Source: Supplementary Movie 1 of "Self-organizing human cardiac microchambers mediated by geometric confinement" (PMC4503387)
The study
The authors grow human pluripotent stem cells on micropatterned surfaces, differentiate them towards heart cells with small molecules that modulate WNT signalling, and ask how physical confinement and biochemical signals act together in early heart tissue formation.

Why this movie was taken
It is earlier background material, not one of the micropatterned cultures. It shows cardiac tissue derived from a 39-day-old embryoid body (an aggregate of differentiating stem cells), grown without the patterned confinement. The caption says the cells are human embryonic stem cells, whereas the main text says human induced pluripotent stem cells; the line is not given. No drug treatment is mentioned. It is a single panel: a grey transmitted-light image of the tissue with a red signal over part of it. The paper does not say what the red reports, so it should be described only as red signal. Frame interval, duration and scale are not given, and no clock or scale bar is visible in the frames supplied.

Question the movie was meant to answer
What does tissue in an unpatterned embryoid body look like at this age, how is it organised, and does any part of it move or change over time?

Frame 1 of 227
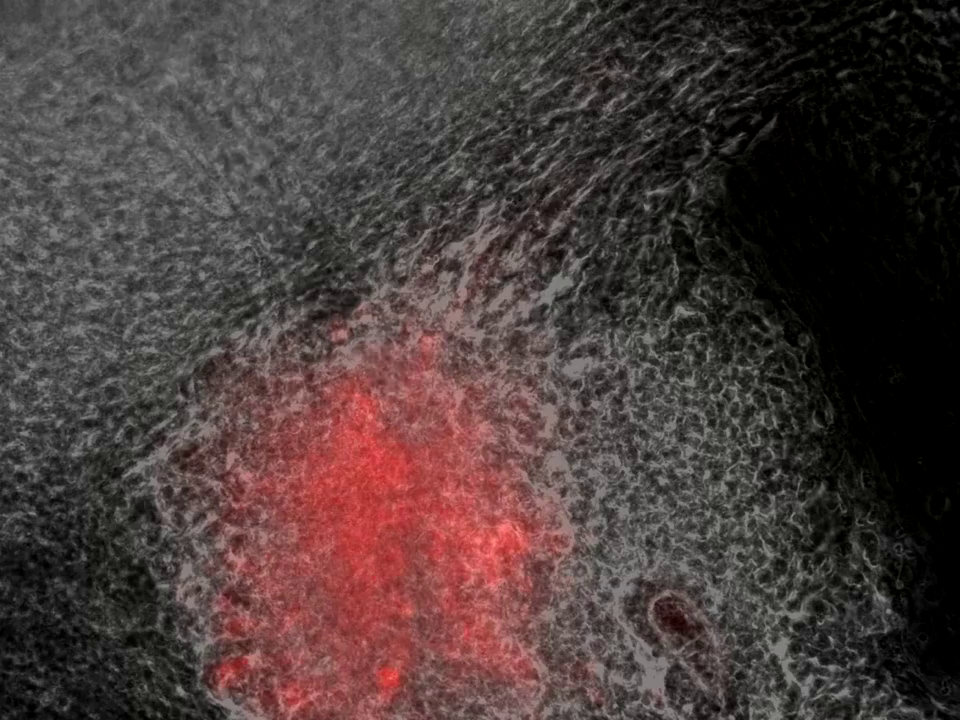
By day 39 this embryoid body has sorted into neighbouring tissues of different texture, without any patterned boundary to guide it. A compact patch carries the red signal, strongest in its interior and patchy towards a fairly distinct margin. Because the reporter is unidentified, the signal cannot by itself show that these cells are cardiac, and tissue thickness may add to its brightness. From the top of the patch, elongated cells run together in an aligned band away from it, perhaps stromal or muscle-like cells lined up along tension or matrix. Beside the patch lies a cobblestone sheet of rounded to polygonal cells, epithelial-like in form, containing a small rimmed structure that may be a cyst or lumen. Denser, finer-textured tissue lies on the opposite side.

In other stem-cell cultures, cardiomyocytes arise alongside stromal, endothelial and epithelial cells. Pacemaking cells fire spontaneously, gap junctions spread the excitation, and calcium release makes sarcomeres shorten, pulling on non-contractile neighbours as well. The movie can test whether any region here moves rhythmically, and whether that motion stays within the labelled patch or reaches the adjoining tissue. A single frame shows organisation only; contraction, and any change in signal, remain to be seen.

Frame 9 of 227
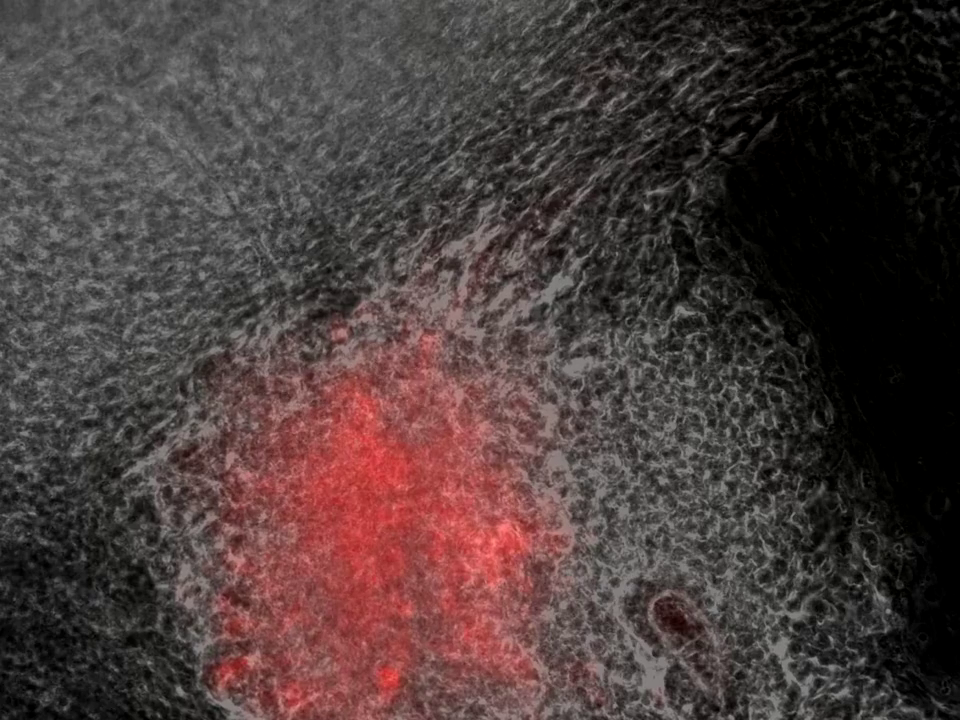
The tissue settles into rest over this interval. In the first three or four frames the patch and the base of the aligned band ease outward by a last trace, well under 1% of the patch's width, and then stop. This is too small to show alone what came before, but it could be the tail of a relaxation already under way when the movie began. After that the labelled patch, its margin, the band and the cobblestone sheet with its rimmed structure all keep their shape and position, with no shortening or tugging. The red signal also holds its pattern and strength, with no spread into neighbouring cells.

This does not rule out beating. In other stem-cell-derived heart tissue, cardiomyocytes rest between beats with low cytosolic calcium and relaxed sarcomeres until a pacemaking cell fires. The region could equally be non-contractile, or move too little to resolve here. Because the frame interval is unknown, the length of the quiet period cannot be turned into a beat rate. These frames do give a resting outline against which later displacement can be judged.

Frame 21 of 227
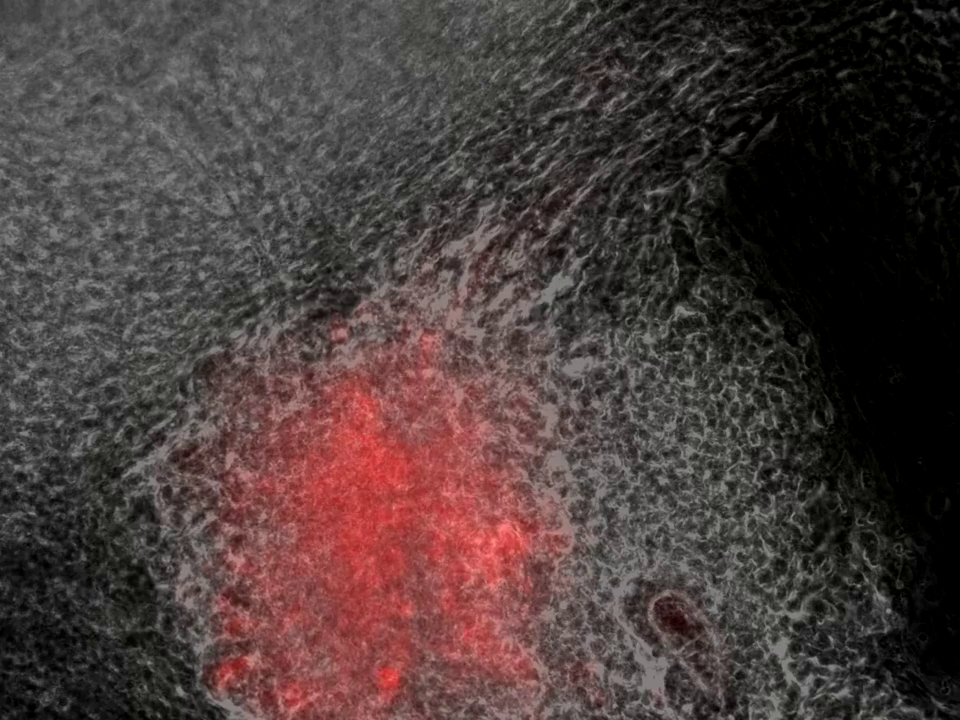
The tissue makes no contraction over this interval. The labelled patch keeps its margin, the aligned band stays where it was at its base, and neither the cobblestone sheet nor its rimmed structure is pulled toward the patch. The largest difference is a slight change in fine texture in a narrow strip of the dense tissue beside the patch and band. The cells around that strip do not move, so it looks like an imaging change rather than shortening.

The red signal also holds its distribution. Constancy in resting tissue says little about what it reports, since a stable label, an indicator at rest or a still fluorescence image laid over the recording would all look the same. The quiet stretch is now longer, but without a frame interval it still cannot separate a pause between beats from non-contractile tissue.

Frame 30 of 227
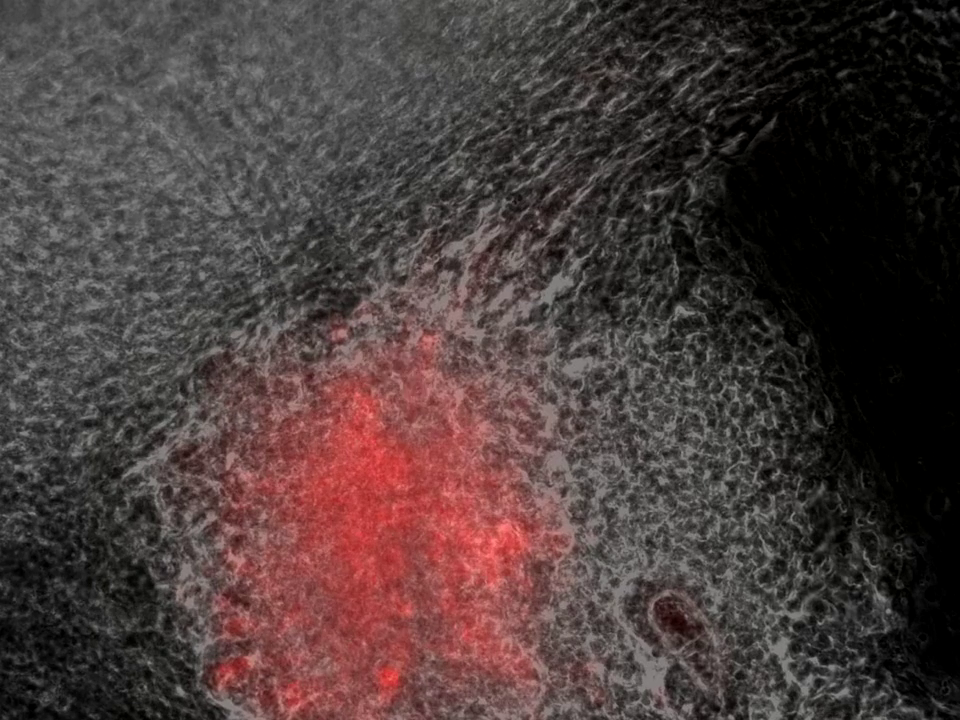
The labelled patch probably makes its first complete beat here, a brief contraction that draws the surrounding tissue inward. The tissue is at rest in frame 21, is strongly displaced by 22, stays so through 25, is mostly back by 26 and lies within a few percent of rest by 28. Cells along the margin opposite the cobblestone sheet and at the base of the aligned band move toward the patch interior by about 3% of the patch's width. A fast onset with a slower return fits cardiomyocytes that shorten as calcium is released and relax as it is pumped back; single human stem-cell-derived cardiomyocytes also relax more slowly than they contract (PMC3984432). The end of the patch away from the band reaches its greatest displacement a little later, near frame 24, so shortening is not simultaneous everywhere. Recurrence is needed to confirm a beat.

The near edge of the cobblestone sheet is drawn slightly toward the patch, while its far part and the rimmed structure barely move. The red pattern stays fixed while cells slide beneath it, so it is probably a still fluorescence image laid over the recording and cannot report calcium during the beat.

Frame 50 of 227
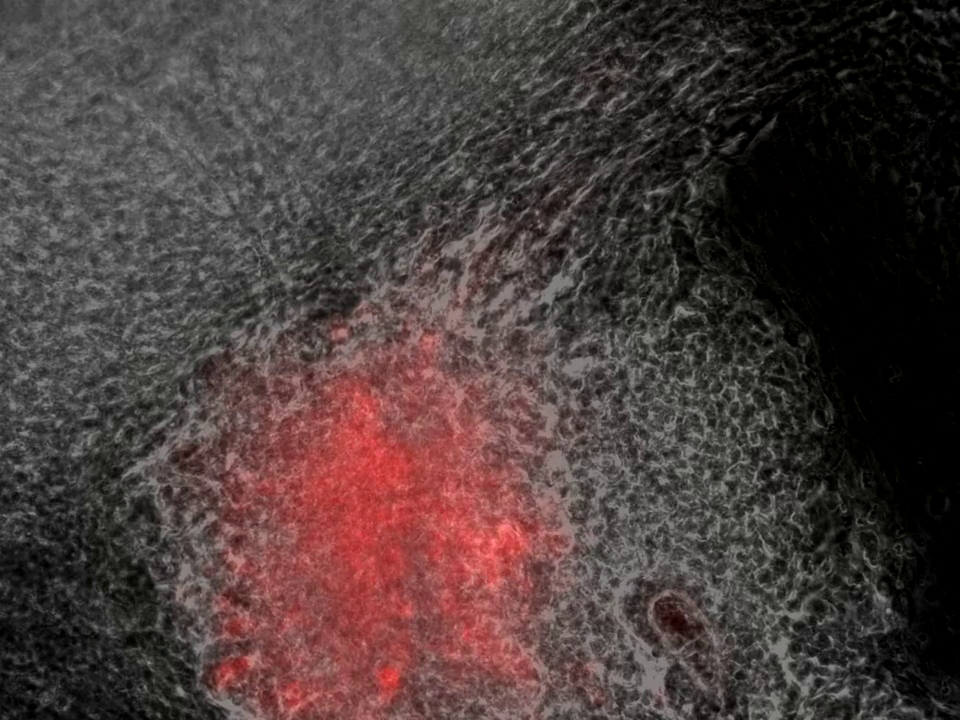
The tissue returns to quiet and shows no second full twitch. Cells along the patch's margin and at the base of the aligned band stay at their resting positions, and the cobblestone sheet and its rimmed structure are not displaced. The patch has also returned to its earlier outline, so the movement that began at frame 22 left no lasting deformation, as expected if cells shortened and relaxed elastically. Right at the end, from frame 49, the patch and its surroundings shift by a barely detectable amount, which could be the start of another contraction.

If the earlier movement was a beat, the cells have spent most of this interval in a long rest, probably with calcium cleared from the cytosol and sarcomeres relaxed until a pacemaking cell next reaches threshold. Any regular cycle would then be at least about 27 frames long. Without a full recurrence, the beat remains provisional. The fixed red pattern adds no information about activity during the pause.

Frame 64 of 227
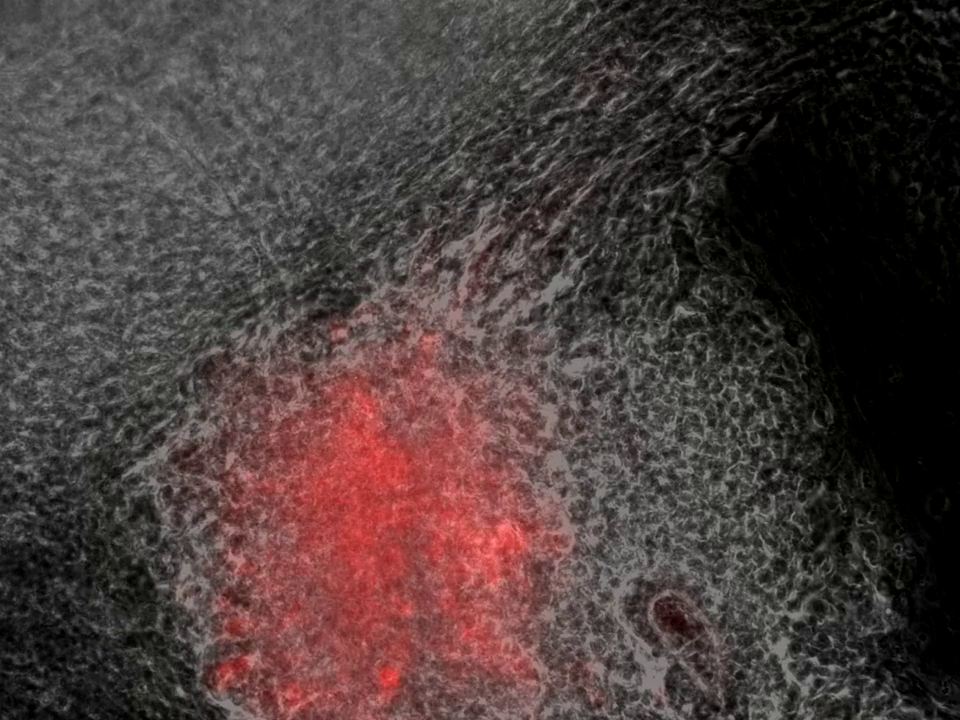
The labelled patch contracts again, and this recurrence makes spontaneous beating the best reading. Still essentially at rest in frame 50, the tissue is close to its greatest displacement by 51. The margin opposite the cobblestone sheet and the base of the aligned band have moved inward by about 3.5 to 4% of the patch's width. About 60 to 70% of that shift remains at frames 53 to 55, little more than a tenth at 56, and almost none by 58. A quick onset and slower recovery fit sarcomeres shortening on calcium release and then relaxing as calcium is cleared from the cytosol.

The two contractions are roughly 29 frames apart, which suggests a slow pacemaker, though one interval cannot establish regularity. The same regions move the same way both times, so contractile cells probably lie in or just beneath the patch and are electrically coupled. The end of the patch away from the band again peaks and relaxes later. The cobblestone sheet's near edge is drawn in by less than 1% of the patch's width, and its far part and the rimmed structure hardly move, so little displacement reaches them. The red pattern again stays fixed as the cells move under it, so it can show neither a calcium transient nor the absence of one.

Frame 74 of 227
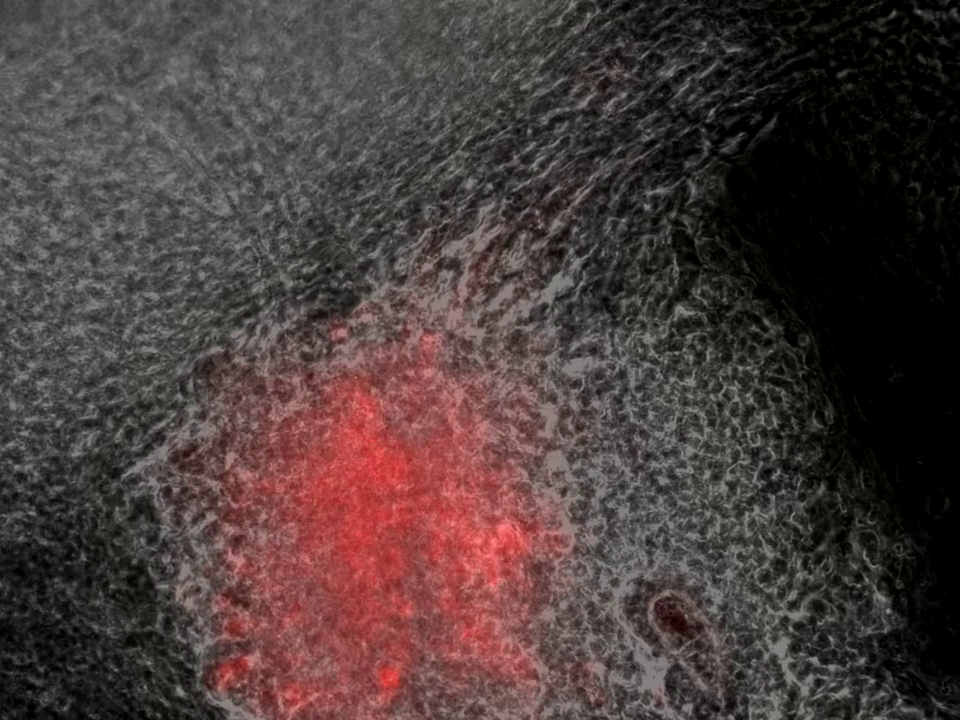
The tissue rests between beats, with no twitch visible from frame 64 to 74. The patch margin, the base of the aligned band and the cobblestone sheet all hold their positions, and the patch keeps the outline it had before either beat. Two contractions have therefore left no visible residual shortening, which argues against progressive creep or cells pulling loose and fits elastic recoil once the sarcomeres let go.

This pause has now lasted about 15 frames since the tissue recovered near frame 59. Pacemaking cells, if they set the rhythm here, are probably drifting slowly back toward threshold, a process transmitted light cannot show. If the 29-frame interval holds, the next beat should begin near frame 80; a clear miss would point to an irregular pacemaker. The red pattern is unchanged, but since it also stayed fixed while the tissue beat, it says nothing about calcium or voltage during this rest.

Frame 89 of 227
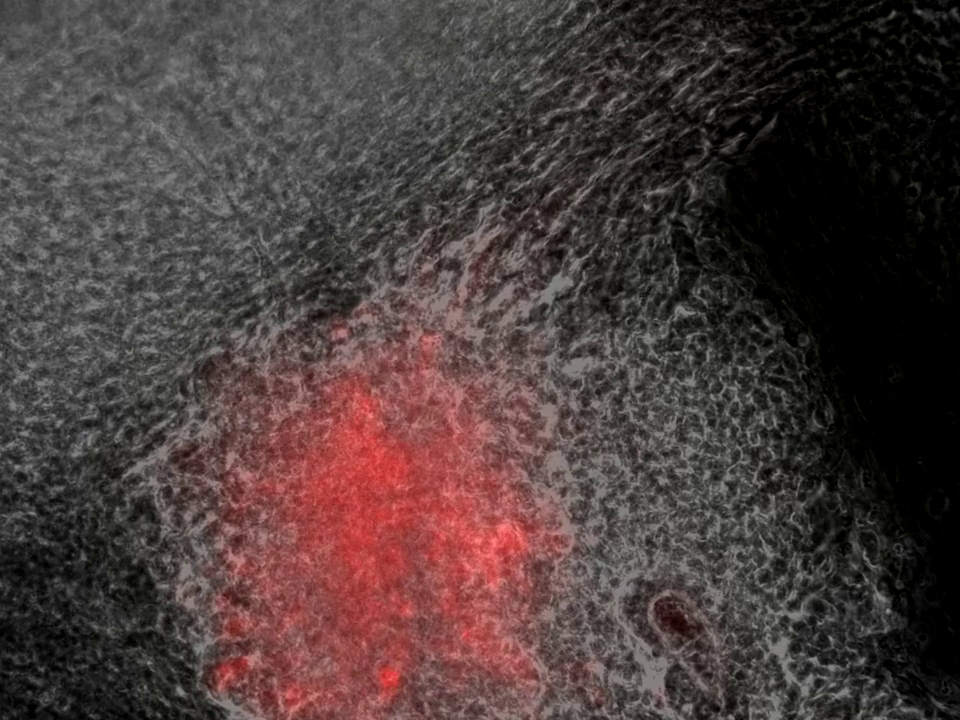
The labelled patch beats a third time, and the repeat makes a fairly regular, spontaneous rhythm likely. The tissue is relaxed at frame 77. At 79 the margin opposite the cobblestone sheet and the base of the aligned band have made about a fifth of their inward movement, and they are fully displaced at 81, by 3.5 to 4% of the patch's width. Somewhat under half remains at 83, less than a tenth at 85, and the pattern matches rest by about 87. That sequence fits rapid sarcomere shortening and slower relaxation as calcium is cleared.

The three beats fall roughly 28 to 29 frames apart, as expected from a single dominant pacemaker. The tissue converges on the patch interior. The base of the band shortens along with the patch, whereas farther along it the displacement fades and the tissue is stretched by about 5%. The contracting zone therefore probably reaches into the base of the band, while most of the band is pulled passively. The end of the patch away from the band has hardly moved at 79 and is later to relax, which could reflect the spread of excitation or a mechanical lag. The rimmed structure barely shifts, and the red pattern stays fixed.

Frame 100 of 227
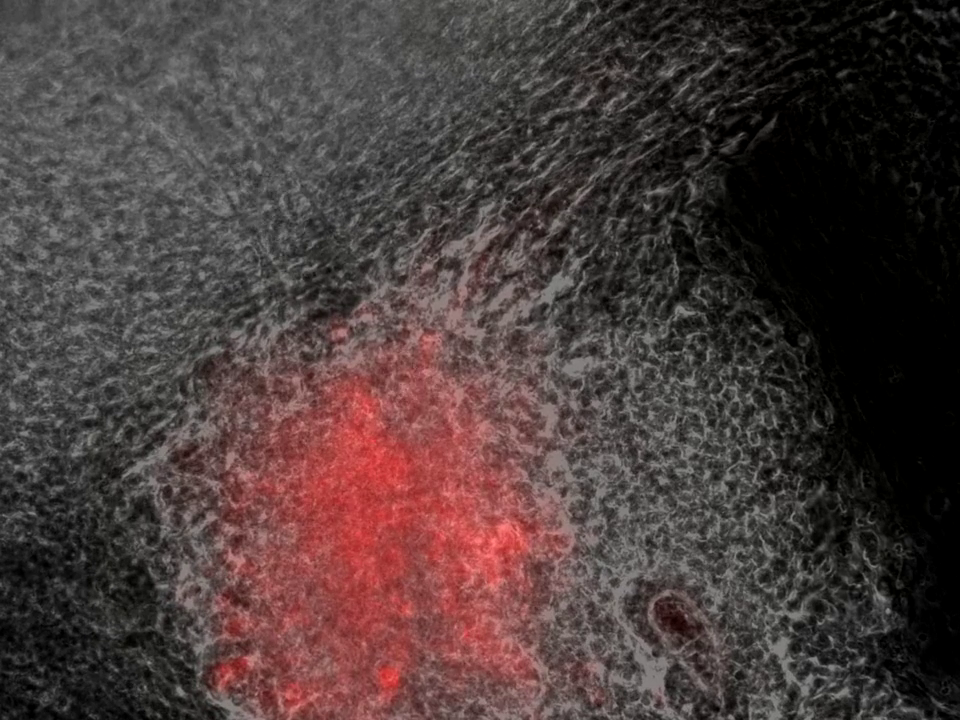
The tissue rests again after its third beat, and no contraction is visible from frame 89 to 100. The patch margin, the base of the aligned band and the cobblestone sheet with its rimmed structure all keep their relaxed positions. The band's base, which moved with the patch in the last beat, shows no twitch of its own, so nothing here suggests that it follows a separate rhythm.

Across the three beats, visible movement takes up roughly a quarter of each cycle and rest fills the remainder. No extra beat interrupts this pause, which fits one dominant pacemaking site, probably depolarising slowly while the coupled cells stay relaxed, rather than several competing ones. If the 28- to 29-frame rhythm holds, the next contraction should begin near frames 107 to 108. The red pattern remains fixed and gives no information on activity.

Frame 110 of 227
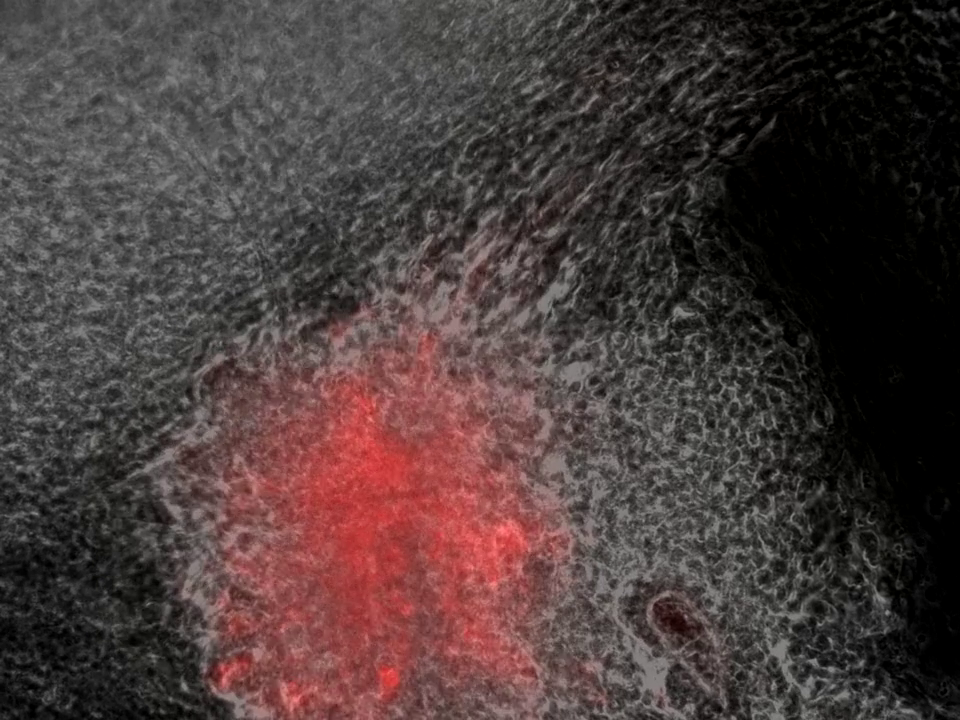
The labelled patch beats a fourth time, when the earlier rhythm predicted it, so one dominant pacemaker firing at a slow, steady rate now has firmer support. The tissue is still relaxed through frame 107. By 108 the margin opposite the cobblestone sheet and the base of the aligned band have made most of their inward movement. At 110 they are still about four-fifths displaced, while the end of the patch away from the band has only now reached its full displacement. The earlier-moving tissue is therefore near the start of relaxation, probably with calcium beginning to be cleared, while the far end is at its peak.

The margin and band base move together at the resolution available, which fits rapid electrical spread through gap junctions, with passive pulling carrying tissue farther along the band. The lag at the far end may be a conduction delay or slower mechanical loading, and motion alone cannot separate them. The rimmed structure barely shifts. The red pattern does not follow the cells, so it does not record this contraction.

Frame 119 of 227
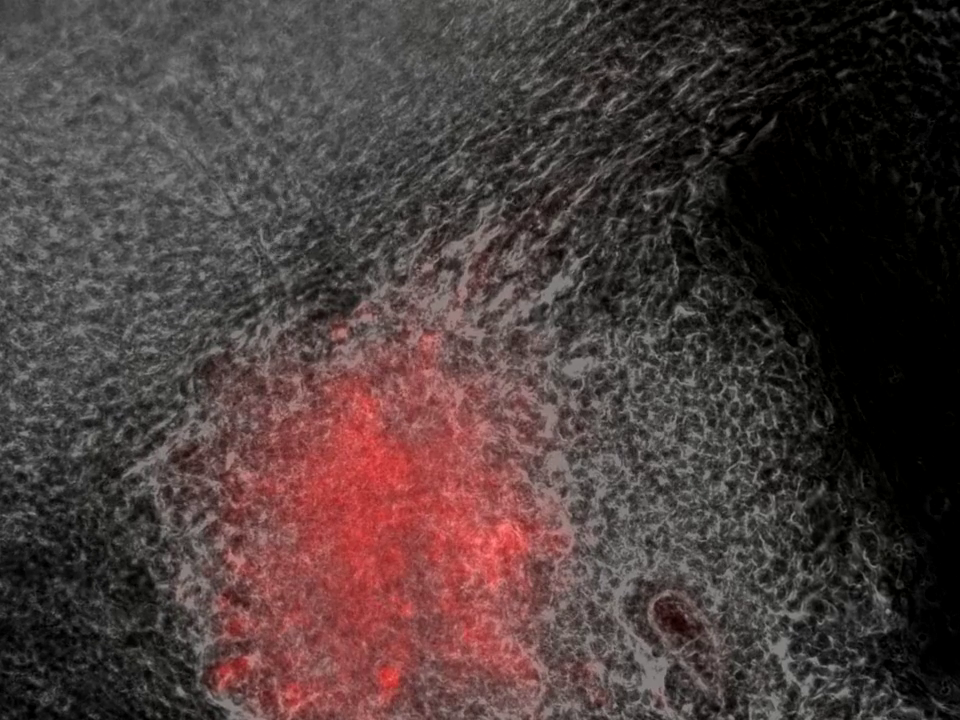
The labelled patch relaxes from its fourth beat and returns to rest. At frame 110 cells along the margin opposite the cobblestone sheet still lie far toward the patch interior, at about four-fifths of their full shift. By 112 to 113 less than a fifth of that shift remains, by 114 only a trace, and from about 116 the resting pattern holds through 119. This outward return fits calcium being pumped back into stores and cross-bridges detaching while the stretched surroundings recoil.

The end of the patch away from the aligned band lags again, keeping nearly half its displacement at 112. Its delay in both contraction and relaxation suggests that it goes through the same cycle slightly later, as a spreading excitation would produce, although viscous loading is another possibility. The rimmed structure settles after a very small shift. If the rhythm holds, the next beat should begin near frames 134 to 136.

